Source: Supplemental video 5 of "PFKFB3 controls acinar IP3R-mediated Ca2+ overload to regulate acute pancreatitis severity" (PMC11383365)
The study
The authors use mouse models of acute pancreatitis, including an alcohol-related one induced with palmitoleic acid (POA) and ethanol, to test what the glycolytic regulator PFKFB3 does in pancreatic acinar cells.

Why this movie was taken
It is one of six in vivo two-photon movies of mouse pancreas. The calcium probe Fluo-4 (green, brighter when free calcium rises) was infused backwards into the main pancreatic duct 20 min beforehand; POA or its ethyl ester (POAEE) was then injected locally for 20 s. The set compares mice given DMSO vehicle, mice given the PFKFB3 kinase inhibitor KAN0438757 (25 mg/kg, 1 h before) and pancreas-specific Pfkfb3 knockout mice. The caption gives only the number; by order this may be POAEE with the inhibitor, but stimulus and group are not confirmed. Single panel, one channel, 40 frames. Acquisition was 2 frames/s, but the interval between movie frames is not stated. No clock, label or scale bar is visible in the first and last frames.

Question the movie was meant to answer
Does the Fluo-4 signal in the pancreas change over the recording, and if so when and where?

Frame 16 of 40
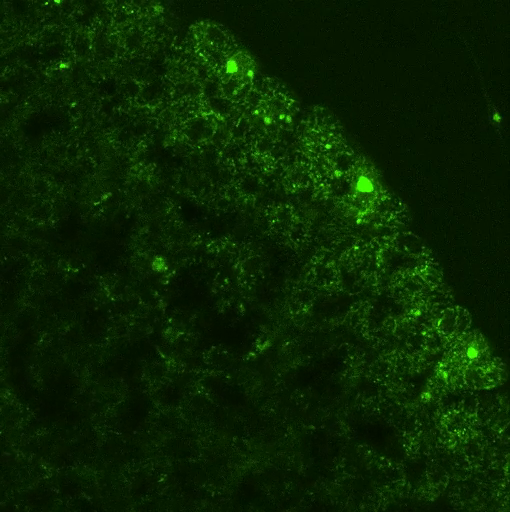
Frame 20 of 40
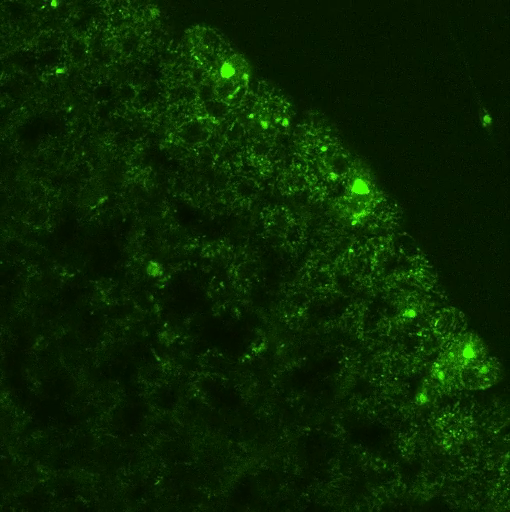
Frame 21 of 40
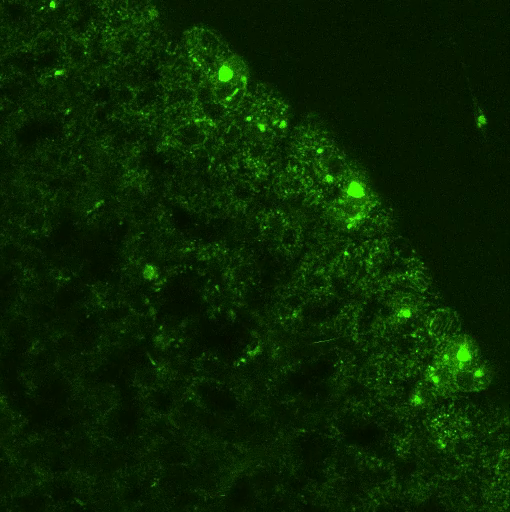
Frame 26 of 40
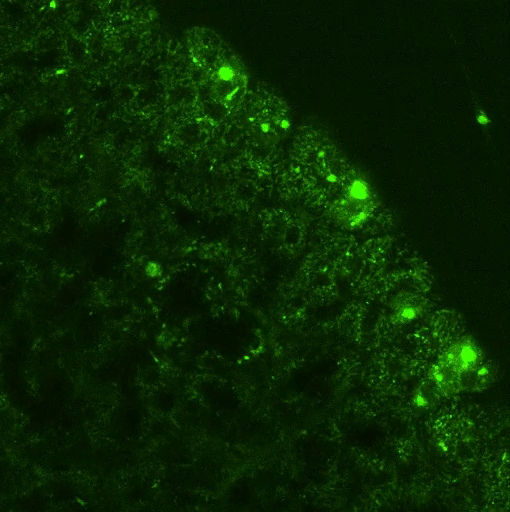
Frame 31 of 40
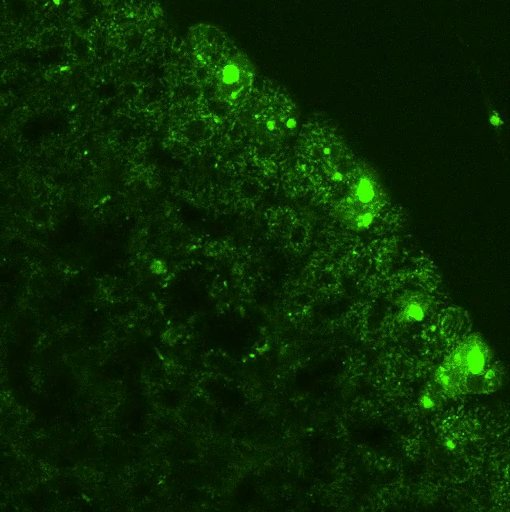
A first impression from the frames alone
Compact bodies come first, and the diffuse signal that follows is lopsided around them. Frames: in three acini a compact body grows before the surrounding cytoplasm brightens. The diffuse signal is asymmetric: in the far-end acinus's neighbour it fans mainly toward the lobule edge (frames 24-40), and in the mid-margin acinus it lies mainly inward, between the two bodies. Optical glare should be roughly symmetric, so this weakens the glare reading left open in the notes. Knowledge: acinar endocytic vacuoles can rupture into the cytosol, and calcium overload can itself promote vacuoles. Inference: the body may mark the point from which one cell loses calcium control or receives leaked dye, with the halo limited by that cell's border.

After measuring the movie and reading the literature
Bright spots grow before whole pancreas cells brighten
In one live mouse pancreas movie, two of two clusters that could be timed show a small bright spot growing first and a weaker glow then filling part of the surrounding cell, but similar spots are already growing before the apparent time of toxin injection, so the movie cannot tell laser damage from disease-related calcium overload.

Whether the bright bodies cause the glow could not be tested: the video is saturated, has no injection time stamp, and no unstimulated or laser-power control exists in the set. What follows is what is seen.

The reader reported compact bodies first and a lopsided glow after. Of three named acini, two can be timed and both agree: far-end body at frame 11 with cytoplasm at 13-15; the acinus before it, body at 13 with its main cytoplasmic patches at 17-19. The mid-margin body is nearly saturated in frame 1. Two dim patches, one in each of two acini, crossed threshold early (frames 9 and 10), and a bright compact object will always cross a threshold a little sooner, so the order is supported rather than proved.

The glow is lopsided around all three bodies, but not around the top-margin body, and the direction "toward the edge" is only approximate. Glare cannot explain it alone: an off-tissue body fades to bath level within the same distance, and the bath by the far-end body stays at 24-26 while its cytoplasm rises from 80 to 235. Two other bath patches did rise late, so a little glare or movement is there.

Elsewhere, bodies grow in three of five other movies. Body-first order is seen in two of these three and not in movie 1; one large movie 4 body gains almost no halo. A body is therefore not shown to be sufficient for a halo.

The cause is open. In all four movies with many bodies, their area already grows in frames 1-10, before the Figure 5 mark at 20 s (frame timing inferred). A body on a strand outside the lobule also grows, and a nucleus-like hole rises only to 78 beside cytoplasm at 235. This resembles spots that grow under repeated multiphoton scanning (PMC4208781), and I give irradiation damage about 40%. Against it, two knockout movies show few or no bodies, and growth is faster after frame 10 in four of four movies; toxin-driven overload gets 30%. The knockout fields look different. Leaking vacuoles, known in isolated cells (PMC6023832), get 15%.

The paper plots ROI means and shows first and last frames; bodies are visible but the sequence was not found in what I read. Decisive tests: an unstimulated movie at equal laser power, raw data with the injection time, a membrane label and a genetically encoded cytosolic sensor.

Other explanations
1. Toxin-driven calcium overload, brightest first in one part of the cell: about 30%. For: few or no bodies in the 2 knockout movies; faster growth after the mark in 4 of 4; overload by POA/POAEE is established. Against: growth before the mark in 4 of 4 (unless the movies start after injection); dim hole.
2. Dye-filled endocytic vacuoles or trapped ductal dye leaking into the cell (reader's inference): about 15%. For: 8-17 um at frame 40 (my scale from Fig. 5, inflated by saturation and merging), halo limited to part of an acinus, dye given by the duct, rupture known in isolated cells (PMC6023832). Against: bodies keep growing and show no drop when the halo rises (saturation could hide one); off-tissue body; a movie 4 body with almost no halo.
3. Blebs or dying cells taking up dye: about 10%. Untested: no membrane or death marker.
4. Glare, defocus or drift alone: about 5%. Against: dark-bath and off-tissue controls. For: late rise of two bath patches; large drift.

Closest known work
Nearest opened: PMC4208781 (passages): spots that multiply and grow under repeated multiphoton scanning, sparing nuclei; differs in being label-free, mostly brain and over many minutes. PMC6023832 (passages): endocytic vacuoles rupture into the acinar cytosol; differs in isolated cells, extracellular tracers, other stimuli. PMC9165796 (passages): acinar calcium imaging in slices, names phototoxicity as a possible confounder. Abstract only: PMC4303308, PMC4112447 and PMC4156068. Left as new: only the timed body-then-halo order with a one-sided halo in vivo, in 2 acini here and some clusters of 2 other movies, cause unknown.

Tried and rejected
Whole-field registration was replaced by body tracking in the main movie because of drift; other movies used registration. Eight-sector ring plots were noisy because rings move with the growing mask, so fixed patches and frame-40 profiles were used. Duplicate frames: none. Mid-margin and top bodies: onset untimeable. Glare as sole cause rejected; a minor share is not. Patches were chosen by eye, and no blind choice or shuffle test of onset order was made. Knockout movies are weak controls. Photodamage literature search gave mainly PMC4208781.

